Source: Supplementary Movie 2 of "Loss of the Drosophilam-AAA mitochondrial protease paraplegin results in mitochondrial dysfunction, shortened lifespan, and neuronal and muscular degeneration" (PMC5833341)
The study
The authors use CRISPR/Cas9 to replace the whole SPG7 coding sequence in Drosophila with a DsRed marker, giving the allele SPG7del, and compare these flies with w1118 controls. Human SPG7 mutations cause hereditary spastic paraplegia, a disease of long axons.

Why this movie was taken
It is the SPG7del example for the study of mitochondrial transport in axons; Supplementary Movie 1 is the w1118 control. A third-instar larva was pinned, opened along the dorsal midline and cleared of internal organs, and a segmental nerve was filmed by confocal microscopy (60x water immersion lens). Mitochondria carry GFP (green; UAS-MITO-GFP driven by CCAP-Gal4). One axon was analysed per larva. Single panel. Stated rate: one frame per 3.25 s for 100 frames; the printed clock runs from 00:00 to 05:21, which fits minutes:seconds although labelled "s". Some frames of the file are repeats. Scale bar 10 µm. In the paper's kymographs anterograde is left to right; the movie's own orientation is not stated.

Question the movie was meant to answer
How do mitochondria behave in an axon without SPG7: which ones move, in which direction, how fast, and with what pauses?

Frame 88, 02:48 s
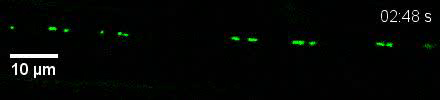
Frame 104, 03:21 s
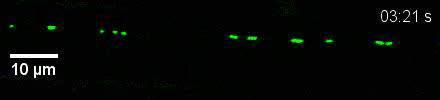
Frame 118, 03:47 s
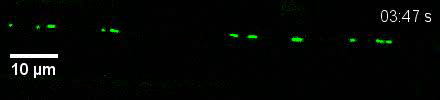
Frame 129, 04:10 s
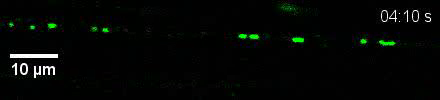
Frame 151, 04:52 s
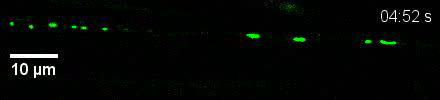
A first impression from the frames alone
Two small mitochondria travel as a tandem pair: they touch, part by at most about 2 µm, and touch again. Seen: from about 02:42 to 05:21 the two outlines meet near 02:45, 03:44-03:57, 04:29-04:39 and 05:11. Between contacts their centres separate by only about 2 µm. Usually one steps ahead, stalls, and the other catches up. After 04:52 the leader also slips back toward its follower. They stay paired while getting past a parked mitochondrion. Inference: two independent travellers with random pauses would be expected to drift apart over 2.5 min. A thin matrix or outer-membrane bridge, a shared ER or microtubule tether, or one track with the leader blocking the follower could each cap the distance. Chance, or a locally slow stretch of axon, could also produce it. The notes treat each contact separately and do not consider a link.

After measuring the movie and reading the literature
Two mitochondria stay close in slow axon stretch
Two small mitochondria moving the same way stay within about 3 µm of each other for 2.6 minutes, but every mitochondrion followed toward the cell body through that piece of nerve fibre is slow there, so staying close needs no tie between them.

What cannot be tested here comes first: no label or laser cut shows whether anything joins the two mitochondria, and there is one pair in one axon. Nothing can be assigned to loss of SPG7.

The pairing itself is seen. Two small mitochondria move toward the cell body (leftward; direction from the matching kymograph in Fig. 7a). Over 49 samples their centres lie 0.3-3.0 µm apart, median 1.7, with four close approaches. The stated limit of about 2 µm is exceeded after the parked body is passed. Identity is inferred where three bodies overlap and where the pair is one spot, so a swap or a passing cannot be ruled out.

Does staying close call for a link? Before contact the two were 3.5-10 µm apart. Left of x=126 px, 4 of 4 retrograde mitochondria tracked are slow, about 0.05-0.07 µm/s, against 0.20-0.22 for the two tracked on the right. The leader was slow before the follower came. The follower therefore caught up in a slow stretch. Independent walkers built only from the two other mitochondria in that stretch stay within 3 µm in 24-43% of runs; one of them alone gives up to 66%. Closeness is thus unremarkable there.

Several results pull the other way. Steps pooled from the whole axon give 3-9%, and steps from the stretch including the pair's own give 9-32%. Step correlation is weakly positive (r=0.31, p=0.06). When a pair member was matched by place with another mitochondrion, 4 of 6 pairings went beyond 3 µm. Few tracks support the comparison, and those two other mitochondria themselves met.

I first favoured shared stopping places. Both long stops of the follower fall within 1.4 px of leader stops, but in only one had the leader already left; in the other the follower ran up to it, which queuing explains as well. With the main drift reference none of four stops by the two other mitochondria matches. Shared sites stay a suggestion.

No matrix-GFP bridge is seen: the mid-gap signal equals the overlap of the two halos. The control movie has no comparable pair, but little chance to show one. The source paper prints these traces in Fig. 7a and plots only pooled values. In Drosophila larval axons, moving mitochondria that travel together around fusion or fission are known.

Verdict: a real, ordinary encounter in a slow stretch, perhaps with some queuing. A tether is neither needed nor fully excluded.

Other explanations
(a) Single-file blocking or queuing, with the slow stretch: about 20%. For: follower halts about 1.3 µm behind the leader at 86-93 and reaches it at its stop at 141-146; order looks kept. Against: at frames 94-114 the leader stepped ahead and the follower did not follow for about 13 samples. Single-file simulation (24-60%) is no better than independent walkers. (b) Physical tether (matrix bridge, outer membrane, ER): about 5%. Against: 3.5-10 µm apart before contact, gap to 3.0 µm after; mid-gap signal 152 +/- 10 (SEM, 22 samples) equals the sum of outer halos, 160, so no GFP bridge. For: weak step correlation (p=0.06). An unlabelled link is not excluded. (c) Mutual slowing after contact: about 5%; against: leader slow beforehand. (d) Codec or drift artefact: <5%. MPEG block edges (x=112, 128) may shift positions 1-2 px, but the pair is also drawn in the printed kymograph.

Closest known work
Nearest: PMC4705540 (opened passages), Drosophila larval axons: 8 of 35 fusion/fission events were between moving mitochondria, usually seen moving together after fusion or before fission. Same preparation class and behaviour; what is left here is one example of repeated touch and part over 2.6 min, in an SPG7del axon. PMC10645962 (opened passages): cargo pairs in COS-7 cells move together >130 s, one pair within ~350 nm; those are stably coupled and not axonal mitochondria, while this gap reaches 3 µm. PMC7873188 (opened passages): C. elegans axonal vesicles pause at fixed places taken as microtubule ends. PMC6823667 (review, opened passages): stationary cargo and actin-rich regions stall passing cargo. PMC4695265: not available, known only from that review.

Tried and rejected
Shared stop sites as the main explanation: narrowed after a check (1 of 2 matches clean; 0 of 4 stops of other mitochondria match). Simulation using the pair's own steps was circular and was replaced by one using only other mitochondria. Simple peak finding failed at overlaps; three-Gaussian fits were used, and unreliable fits (116-124, 143-144, 164, 166, and a few nearby) were replaced by hand-read peaks. A first simulation script crashed and was rerun. GFP bridge sought, not found. The leader looks brighter after the parked body (about 1150 to 1900), but a focus or brightness step near frame 128 makes exchange of material undecidable.

